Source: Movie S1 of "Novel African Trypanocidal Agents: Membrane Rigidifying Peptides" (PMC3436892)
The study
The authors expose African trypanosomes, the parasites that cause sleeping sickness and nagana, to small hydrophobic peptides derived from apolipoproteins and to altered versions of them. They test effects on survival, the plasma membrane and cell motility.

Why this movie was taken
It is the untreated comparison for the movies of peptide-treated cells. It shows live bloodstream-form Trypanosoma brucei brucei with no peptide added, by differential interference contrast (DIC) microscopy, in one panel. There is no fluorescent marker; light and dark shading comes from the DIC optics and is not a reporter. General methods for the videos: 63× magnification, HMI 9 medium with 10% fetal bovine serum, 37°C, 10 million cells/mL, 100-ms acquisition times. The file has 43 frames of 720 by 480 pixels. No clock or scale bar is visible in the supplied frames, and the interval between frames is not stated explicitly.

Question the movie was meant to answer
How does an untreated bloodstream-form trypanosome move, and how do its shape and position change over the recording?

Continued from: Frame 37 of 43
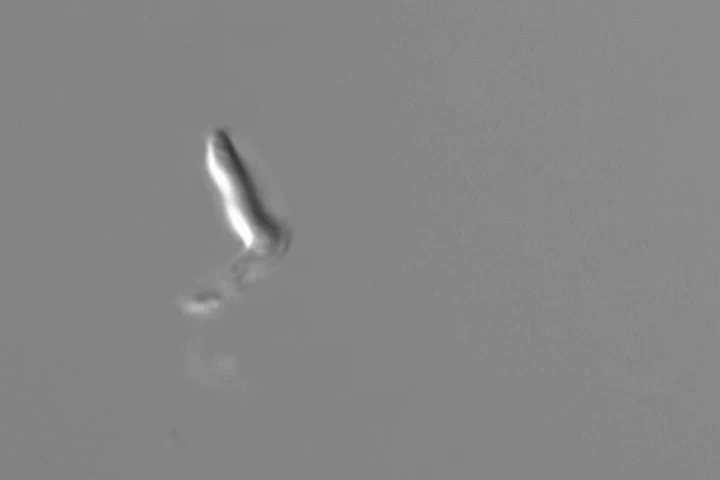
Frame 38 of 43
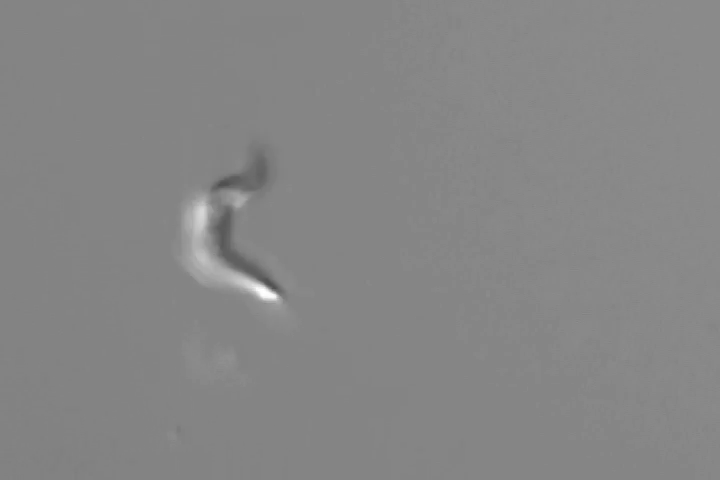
The trypanosome snaps its mid-body bend to the opposite side in one step, still beating at full strength with no clear headway. The middle swings across by about a third of a body length, while the anterior sweeps the other way by more than a third and the posterior by about a seventh, again as expected of balanced forces on a flexing cell.

Bending now reaches deep into the thick half: the rod-like posterior of frame 37 has become an S, hooked near its end, much as in frame 15. A rod turning into several bends also keeps the loose pose order. The dim posterior has probably twisted out of focus, so the narrow join at its hook is not evidence of constriction.

The anterior is a continuous, tapering arm again, confirming that its gaps in frame 37 were not breaks. The faint extension beyond it is probably the free flagellar tip or a part turned through depth. The posterior's slight forward shift can be explained by hooking, so it is not evidence of propulsion.

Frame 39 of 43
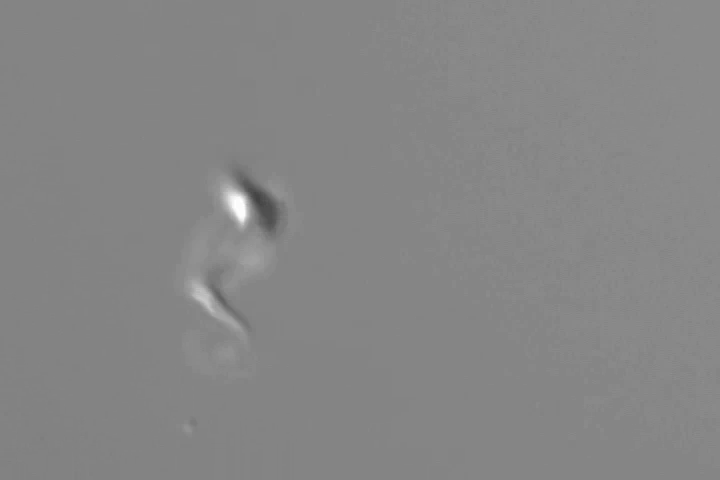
The trypanosome reverses its mid-body bend again and twists strongly through depth, so its beat is still deforming the cell in three dimensions. The broad C of frame 38 becomes a zigzag: the middle swings across by roughly a quarter of a body length, while the posterior and the anterior arm swing the opposite way, the anterior further. That repeats the counter-swing of a flexing body.

The posterior and anterior remain distinct but the middle almost vanishes, probably because it arches out of the focal plane. Faint contours still link the two halves, so the cell has not broken. The stubby, high-contrast posterior has probably unhooked and tilted, and is not evidence of swelling.

Its tip lies slightly nearer the anterior, against the objects' slow drift. Weak forward swimming is possible, but unhooking and tilting explain the shift equally well. The faint ring beside the anterior is probably the out-of-focus object, already nearby in frame 38, rather than looped flagellum.

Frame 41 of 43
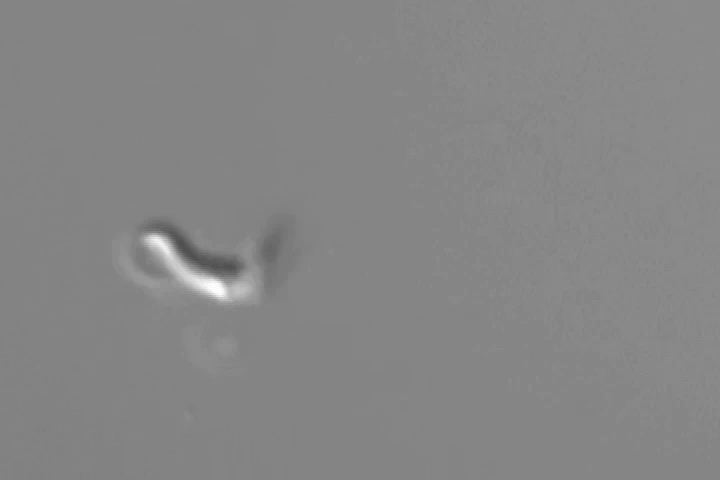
The trypanosome folds out of its zigzag into a sharp V and whips its anterior to a new side, so its beat now reorients the cell. In frame 40 the mid-body elbow flips across while the anterior sweeps by more than half a body length. In frame 41 the elbow stays nearly put as the anterior curls back at its end, and a faint loop beyond is probably the thin tip and free flagellum turned through depth. The visible long axis ends about 70 degrees from its direction in frame 39, undoing much of the gradual turn since the opening, and the whole outline shifts about a tenth of a body length toward the new leading side. This may begin a tumbling turn, but a single stroke could look the same.

The posterior, followed step by step, becomes a blurred arm, then a dim, short one. It has probably tilted steeply out of focus, so its tip's approach to the elbow is not evidence of swimming or contraction. The anterior arm now looks as thick as the posterior did, so polarity rests on this tracking, not thickness.

The faint ring of frame 39 stays behind as the anterior leaves, confirming it is a separate object. Its drift has nearly stopped, so flow is a weaker explanation for the cell's position here.

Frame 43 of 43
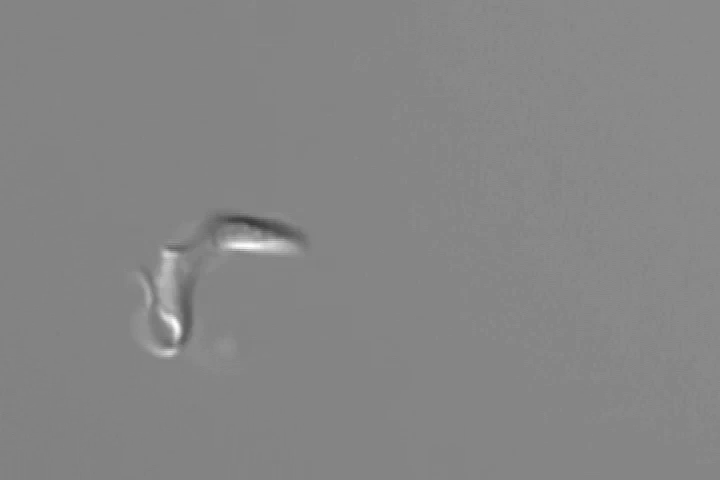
The trypanosome ends the recording still beating vigorously, folding its anterior tightly and throwing its mid-body bend across in one step. In frame 42 the anterior doubles back at a hairpin into a thin filament, probably its narrow tip and free flagellum, supporting the reading of frame 41's faint loop. By frame 43 the mid-body swings one way by about a quarter of a body length and the hairpin the other way by roughly two-fifths, while the posterior tip barely moves.

The thick half, too, has swung by more than 60 degrees since frame 41, so the reorientation involves the whole cell and not just its leading end. The long axis stays well away from its direction in frames 28 to 38, which favours a real turn; but it has begun to swing back, and too few strokes remain to call it a tumble.

The posterior returns long and tapered, supporting tilt rather than contraction. The narrow join in frame 43 is probably the body twisting through depth. Overall, this untreated cell stays flexible and strongly motile without persistent swelling. It travels little across the field after its early advance, yet it gains ground on the drifting particles, so slow forward swimming against flow is likely. Beat frequency and wave direction remain unresolved.

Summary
This untreated trypanosome beats hard from frame 1 to 43, bending elastically without lasting distortion. From other work, dynein in its attached flagellum drives bends that an elastic microtubule corset transmits to the body, twisting the cell and pulling it forward tip first (PMC3499580). Here the cell advances thin end leading in frames 1–7, about half a body length at the posterior, though about half of that falls in the first step and may include sample movement. It then travels little across the field. Frames 16–21 repeat sinuous, elbowed and swept-arm poses in order, but later timing loosens. Its middle and ends repeatedly swing in opposite directions, as expected when forces balance along a flexing body. In frames 24–26 the body is displaced rigidly within single frames, so the jump forward at 25 and back through 27 is probably sample movement or a burst of flow. The long axis turns gradually by about 60 degrees up to the 30s, then swings back in 39–43. Dimming, shortening and widening repeatedly reverse, favouring rotation or tilt over contraction or swelling. Real times are unavailable because no frame interval is given.

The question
The movie answers this partly. The untreated cell bends vigorously throughout, changing among elbow, zigzag, S and near-straight poses (frames 1, 21, 26, 36, 43), and recovers a slender outline. Its centre finishes about six-tenths of a body length from its start, broadly toward the presumed anterior, but this includes the displacement at 24–27. Measured against drifting particles, it gains about a fifth of a body length in frames 17–23 and about a half in 28–43, so slow forward swimming probably continues. Rolling through depth is likely from changing focus but is not tracked directly. Speed, beat frequency and wave direction cannot be read, and polarity is inferred. One cell cannot represent the untreated population.

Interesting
1. Flow may hide forward swimming. A tiny particle in frames 17–23, then an out-of-focus object and a second particle after frame 27, all drift toward the presumed posterior side at similar rates, about a thirtieth of a body length per frame, while the cell holds or gains ground. The object's drift nearly stops after frame 38, as the cell's outline moves forward. Confidence is moderate that flow or drift exists, low for swimming speed, because the particles may lie in different flow. Tracer beads at the cell's depth would test it.

2. Poses alternate roughly every two frames at the start and every three in 16–21, then lose that timing. This could be a drifting beat rhythm or a steady, faster beat sampled too slowly; persistent swimmers elsewhere beat about 18 times a second (PMC3499580). The repetition is moderately sure, its cause unknown. High-speed imaging with short exposures would separate these.

3. The anterior folds into hairpins (31, 42) while the thick half usually bends more gently, though it too kinks (9, 12, 38). Published models of this cell reproduce greater anterior distortion with a more flexible anterior and a larger flagellar wave there (PMC4288712), and attribute the flexibility to microtubules that do not all reach that end (PMC3499580). Confidence is moderate for the pattern; this movie cannot separate the two causes. Three-dimensional curvature tracing, plus stretching or bending cells with inactive flagella, would test it.

